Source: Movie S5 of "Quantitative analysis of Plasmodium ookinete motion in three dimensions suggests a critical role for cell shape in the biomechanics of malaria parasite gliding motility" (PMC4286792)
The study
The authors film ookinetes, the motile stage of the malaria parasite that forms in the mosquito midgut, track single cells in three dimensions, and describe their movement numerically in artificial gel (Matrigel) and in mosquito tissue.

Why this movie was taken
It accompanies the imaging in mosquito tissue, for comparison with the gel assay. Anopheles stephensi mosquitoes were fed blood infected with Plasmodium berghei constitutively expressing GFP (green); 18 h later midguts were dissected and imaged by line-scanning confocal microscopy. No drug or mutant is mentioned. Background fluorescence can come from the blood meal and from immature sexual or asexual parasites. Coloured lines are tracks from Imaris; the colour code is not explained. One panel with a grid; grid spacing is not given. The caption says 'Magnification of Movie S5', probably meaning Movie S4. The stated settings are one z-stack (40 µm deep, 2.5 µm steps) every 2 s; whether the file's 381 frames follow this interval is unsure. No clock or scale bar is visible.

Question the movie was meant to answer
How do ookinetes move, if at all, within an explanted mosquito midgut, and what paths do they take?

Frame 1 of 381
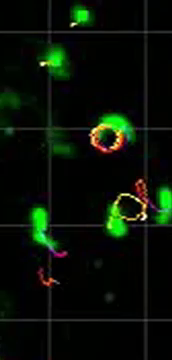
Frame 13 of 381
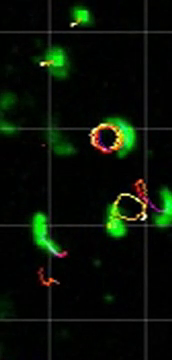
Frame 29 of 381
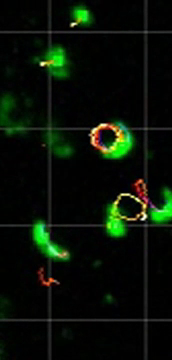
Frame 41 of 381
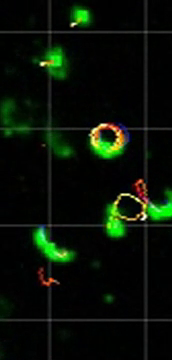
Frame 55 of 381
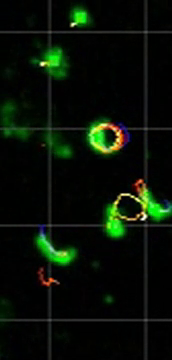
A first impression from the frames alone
Circling ookinete has one slow sector that recurs on each lap. Frames: the cell circles clockwise for more than four laps. It is slow up the left side or over the top (about frames 55-85, 124-156, 207-245, 290-326) and quick down the right side (about 89-109, 161-176, 250-269, 330-350), with no reversal. A constant-speed circle seen tilted should slow in projection twice per lap, on opposite sides; only one slow sector is evident. Inference: a fixed local feature (adhesive patch, cell border, confining wall) probably modulates grip or drag, while the motor itself does not run down. A front/rear adhesion cycle that happens to match the lap time is an alternative.

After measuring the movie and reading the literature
Circling malaria parasite slows once per lap
In one filmed mosquito gut, one malaria parasite gliding in tight circles was slower over the same broad side on each of four complete laps, but the slow stretch shifted from lap to lap, so a fixed spot in the gut is not shown to be the cause.

First the limits: this is one cell in one recording, with four complete laps. The tests that would identify a cause, namely speed from raw 3D stacks, labelled gut tissue, and long circling on uniform gel, cannot be run on these files. The first reader's own refutation test, slow phases that shift from lap to lap, is partly met.

An ookinete in an explanted mosquito gut glides clockwise round a circle of about 2.7 µm radius for 4.8 laps in ten minutes. The first reader said that it slows on one side of each lap. That is seen on 4 of 4 complete laps.

The movie file repeats frames in a regular pattern, and the drawn track hides part of the cell. A simulated cell moving at constant speed under that track gave a false slow side when its centroid was followed. I therefore timed when the front and rear pass each point of the circle. This gave almost no modulation for the constant-speed simulation (at most 0.011) and the correct slow angle for modulated ones. On the real cell it gave 0.33-0.39, at the upper left; the slow half took 65-87 s and the fast half 45-59 s.

Several results count against a sharp, fixed sector. The slow angle moved through 178, 137, 143 and 112 degrees, and one lap was slow nearly all round. Centroid speed fits 0.92 cycle per lap better than exact locking. Some subsets show a sizeable second slow phase (0.24-0.36), which leaves room for a contribution from tilt, as does the shorter, dimmer look of the cell in the slow sector. Still, constant 3D speed would need some 23 µm of vertical travel per lap, which the nested loops of Fig. 2E do not suggest. Drift is far too small.

The cause is untested. A local feature would explain the recurring side; a grip rhythm close to the lap time, or chance stop-and-go, would explain the shift. The fast peaks come 108, 164 and 130 s apart, so no steady clock is shown. Front and rear slow 57-76 degrees apart, between what whole-body and place-bound slowing predict, so that does not decide either. Four other tracks in the field also vary in speed, and p of about 0.02 rests on four laps.

The source paper plots this circle and gives average in vivo speed, period and radius; I found no speed along the orbit. Spinning ookinetes are well known. What remains is a small addition: uneven speed within a known movement, in one cell.

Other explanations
1. Local patch, border or wall. For: same broad side on 4 of 4 laps, R about 0.9. Against: slow angle moves by 58-71 degrees over four laps, exact locking fits less well, third complete lap slow nearly all round, no tissue labelled. About 40%, mostly for a feature that is not strictly fixed.
2. Internal rhythm or chance stop-and-go. For: shifting slow angle; four other S4 tracks also vary in speed. Against: fast peaks 108, 164 and 130 s apart, so no steady clock. About 40%.
3. Tilted constant-speed circle or height changes. Against: mid-body second harmonic small (0.05-0.14); constant 3D speed at 14 µm/min would need about 23 µm of vertical travel per lap (biased centroid speed), and Fig. 2E shows compact nested loops. For: some second harmonics reach 0.24-0.36, and the cell looks shorter (91 versus 114 degrees) and dimmer (0.93 versus 1.13) in the slow sector. No 3D coordinates are available. About 13%.
4. Overlay, drift, frame repeats. Overlay bias is serious for centroid tracking, but the passage-time null is at most 0.011; the synthetic cell is simpler than the real one. Drift 0.2 against about 8 µm/min. About 7%.

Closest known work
Nearest opened: PMC7471008 (passages). Ookinetes often spin in circles on the midgut surface and slow down inside cells; it cites Vlachou 2004 (not opened) for stationary rotation. Same behaviour; what is left as new is a measured once-per-lap speed change in one cell.
PMC4286792 (opened; source): same cell and orbit, average speed only.
PMC3402405 (passages): helical gliding in wild type at 6.8 µm/min, lost in IMC1h mutants, frames every 20 s; no within-loop speed in the passages read.
PMC8033522 (abstract opening only): ookinetes in gels change path, not speed, with elasticity; if it carries over to tissue, it speaks somewhat against local stiffness as the cause.
PMC12884444 (abstract opening only): sporozoite force generation. Münter 2009 and Hegge 2010 (stick-and-slip in sporozoites) known only through the source paper's citation.

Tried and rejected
Centroid speed alone: rejected as main measure after a constant-speed synthetic cell gave a false 0.30 harmonic. First passage-time run had lap-label errors (residual about 10 s); corrected in a check. Crude S4 tracking of the ring cell jumped to the neighbour; not used. Frame repeats and drift rejected as causes; tilt disfavoured, not excluded. The sporozoite adhesion-turnover paper was not found. Not run, no calls or data left: raw 3D speed, tissue labels, long circling on gel, and passage-time fits of cycle-per-lap.

